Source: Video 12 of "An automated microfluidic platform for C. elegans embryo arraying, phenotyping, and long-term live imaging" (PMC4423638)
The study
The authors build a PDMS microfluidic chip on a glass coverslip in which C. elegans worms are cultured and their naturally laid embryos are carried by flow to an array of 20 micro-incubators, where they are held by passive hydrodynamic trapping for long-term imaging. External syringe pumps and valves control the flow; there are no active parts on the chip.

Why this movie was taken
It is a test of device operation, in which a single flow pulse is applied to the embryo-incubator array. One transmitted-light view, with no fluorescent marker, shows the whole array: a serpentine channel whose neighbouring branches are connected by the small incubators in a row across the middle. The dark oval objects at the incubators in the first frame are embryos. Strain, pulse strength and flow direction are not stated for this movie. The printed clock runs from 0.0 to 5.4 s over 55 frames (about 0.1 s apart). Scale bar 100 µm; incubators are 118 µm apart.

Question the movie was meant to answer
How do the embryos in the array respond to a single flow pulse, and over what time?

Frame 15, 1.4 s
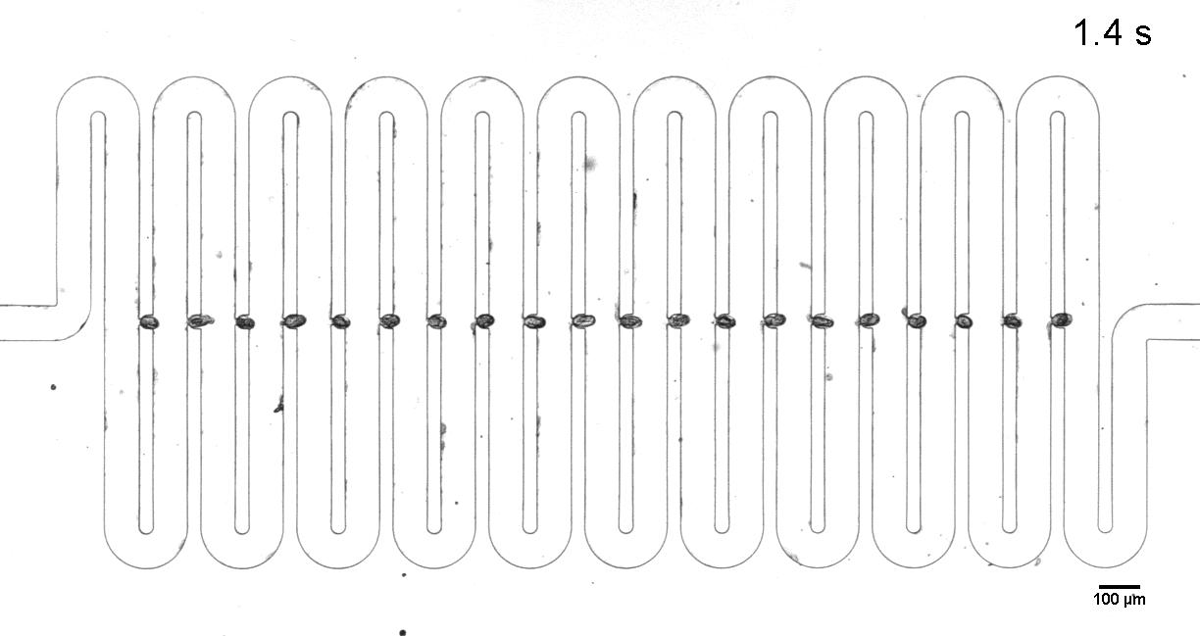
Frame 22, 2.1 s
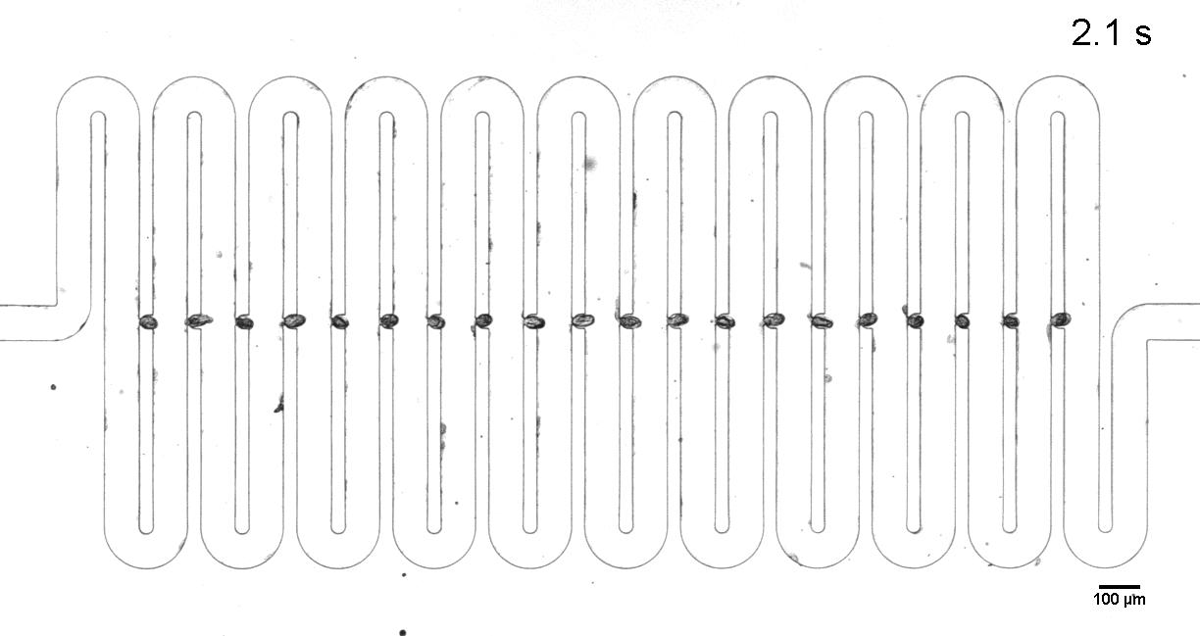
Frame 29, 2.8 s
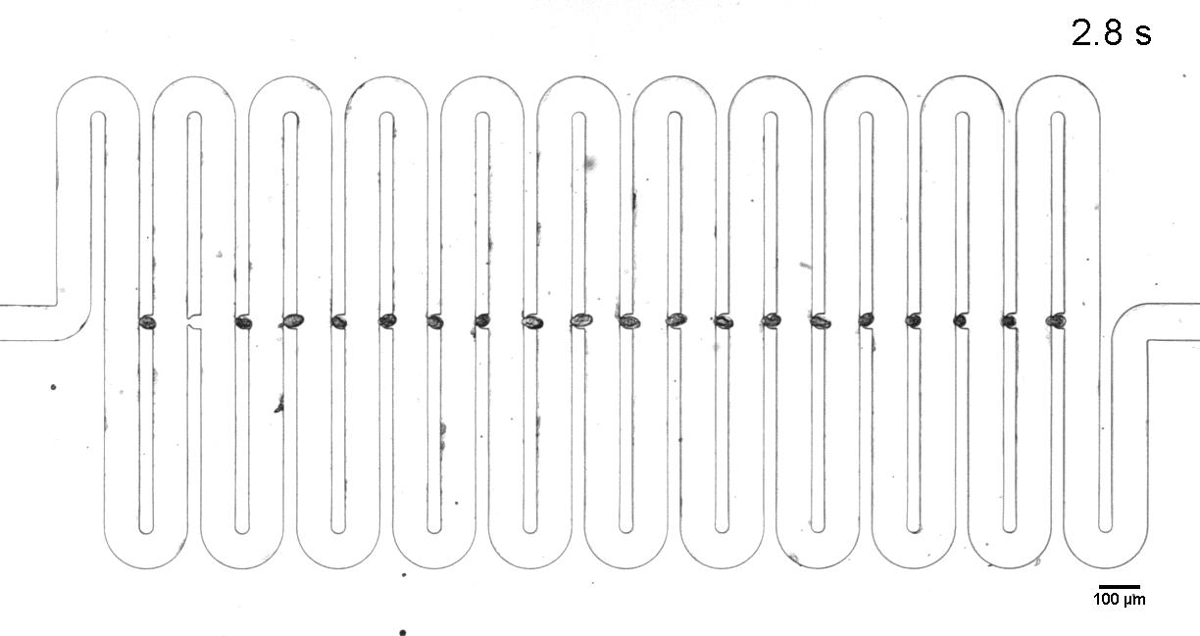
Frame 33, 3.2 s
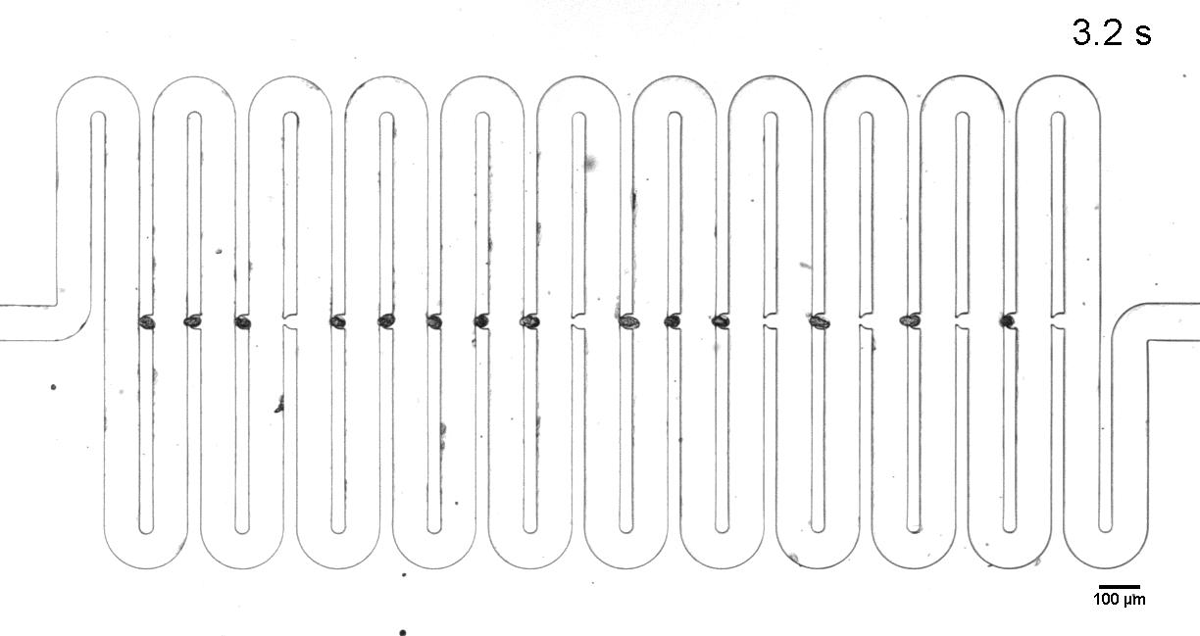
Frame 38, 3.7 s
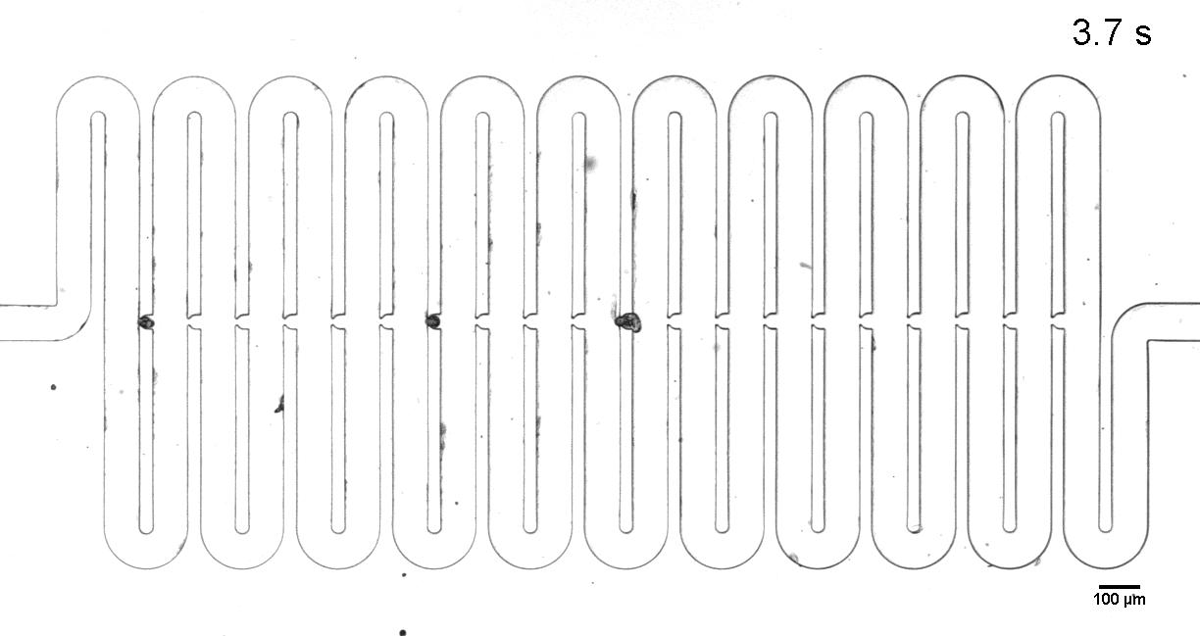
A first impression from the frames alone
Apparent one-to-one transfer of a single embryo from the eighteenth trap to the only vacant trap, sixteen sites downstream. Seen: at 2.8 s only the second site is empty. At 2.9 s the eighteenth is empty too, and at 3.0 s the second is filled while the eighteenth is the only vacancy, so occupancy goes 19, 18, 19. Inference: the embryo released from the eighteenth was carried past fifteen plugged sites and caught by the only open shortcut. The notes credit the refill only to embryos released upstream; the count makes the source almost unique. From the image scale, each bypass loop is roughly 1 mm, so about 15 mm was covered in no more than about 0.2 s, or tens of mm/s (rough estimate). Trapping therefore works at high flow on an embryo that had probably just been squeezed through a gap.

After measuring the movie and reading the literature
Freed embryo may refill the only empty trap
In one event, a strong flow pulse emptied a worm-embryo trap near the inlet end and within 0.2 s the only other empty trap, about 17 mm further along the channel, was filled; it is probably, but not provably, the same embryo.

The tests that would prove this transfer came out negative or cannot be run. Matching the embryos by appearance gave no support: the site 18 embryo ranked 13th and 14th of 19 as the source of the new site 2 occupant, although the same test also fails on transfers with only one possible source. A search for an embryo in transit in frame 30, checked with injected embryos, found none for motion smears up to 0.74 mm. High-speed imaging or marked embryos are needed.

What is seen is solid, for one event. Site 2 emptied between frames 25 and 26 and stayed vacant through frame 30. Site 18 was full in frame 29 and empty in frame 30. In frame 31 site 2 was full and site 18 the only vacancy. The count went 19, 18, 19, the only rise in the movie.

Flow runs right to left, so site 18 is upstream, with 15 plugged traps between. Direct transfer remains the best reading, at about 65%. Site 2 caught nothing for five frames, then filled within 0.2 s of the release, and a new embryo from the chamber would have had to skip site 18, which was also open. A relay through an intermediate trap (about 20%) cannot be excluded, since correlation values at sites 10, 16, 4, 8 and 14 overlap those of true replacements. An inlet embryo is about 12%.

Recapture is not a rule. The movie has 28 visible losses and 8 visible gains, only 4 of which have a unique source. Two embryos leaving site 11 filled none of eight open traps downstream, and the 7 to 1 transfer skipped five. In Video 11, 0 of 5 released embryos was seen in a visible vacancy, at coarse sampling.

The first reader's tens of mm/s is only a lower-bound scale: the path needs at least about 87 mm/s. The paper's 5-10 uL/s pulse implies 2-4 m/s and a 5-11 ms transit. That makes catching the embryo between traps in frame 30 a 5-11% chance, which counts somewhat against direct transfer unless flow was slower then.

The source paper already explains the parts: vacant traps capture embryos, and strong flow squeezes them through the drain and empties the array. I did not find refilling during washing there or in the passages read of other papers. What is left is a small operating detail of one device, with no evidence about embryo health.

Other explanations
(1) Relay: the site 18 embryo replaces an intermediate one, which then fills site 2 (about 20%). For: site 10 NCC 0.81 lies in the true-replacement range 0.78-0.95, and site 16 (0.89), 4 (0.91), 8 (0.93), 14 (0.93) also overlap it; correlation cannot exclude it. Against: by eye the same embryos remain, site 10 only tilted. (2) New embryo from the culture chamber (about 12%). For: the inlet is open; no mover was seen in frame 30, as expected if it was still off-screen; traps can be skipped. Against: it must skip open site 18; no catch at site 2 in frames 26-30; no gain at sites 16-20 later. (3) Original site 2 occupant returns (under 2%): would have to travel upstream. (4) Display or splice artefact (under 1%): no duplicate frames, sharp empty-trap outlines.

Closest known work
Nearest opened: PMC4423638 (source): same chip, vacancy capture, drain squeezing and pulse emptying. Left as new: only the observation that during emptying some vacant traps refill (at least 8 of 28 visible losses are offset by gains), including one over 15 plugged traps. PMC6187321 (opened by keyword): excessive pressure squeezes captured cells through traps, treated as loss; recapture not found in the passages read. PMC8433184 (opened by keyword): 100 concatenated embryo incubators, loading only. PMC9416254 and PMC9943735 (opened; keywords gave no match). PMC4872524 (abstract only): valve-controlled trap and release. Searches covered PMC titles and abstracts only.

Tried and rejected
Wrong-row crop and window discarded; repeated at y = 323. Blob and branch searches had no positive control; redone with injected embryos, negative up to 300 px smear. NCC for undetected exchange and identity ranking do not discriminate. Transit time from the fraction of refills caught mid-transit (1 of 8, CI 0.003-0.53) is too loose. My earlier claims that capture is a least-resistance rule and washing a cascade are withdrawn: 28 losses, 8 gains, and several skipped open traps.

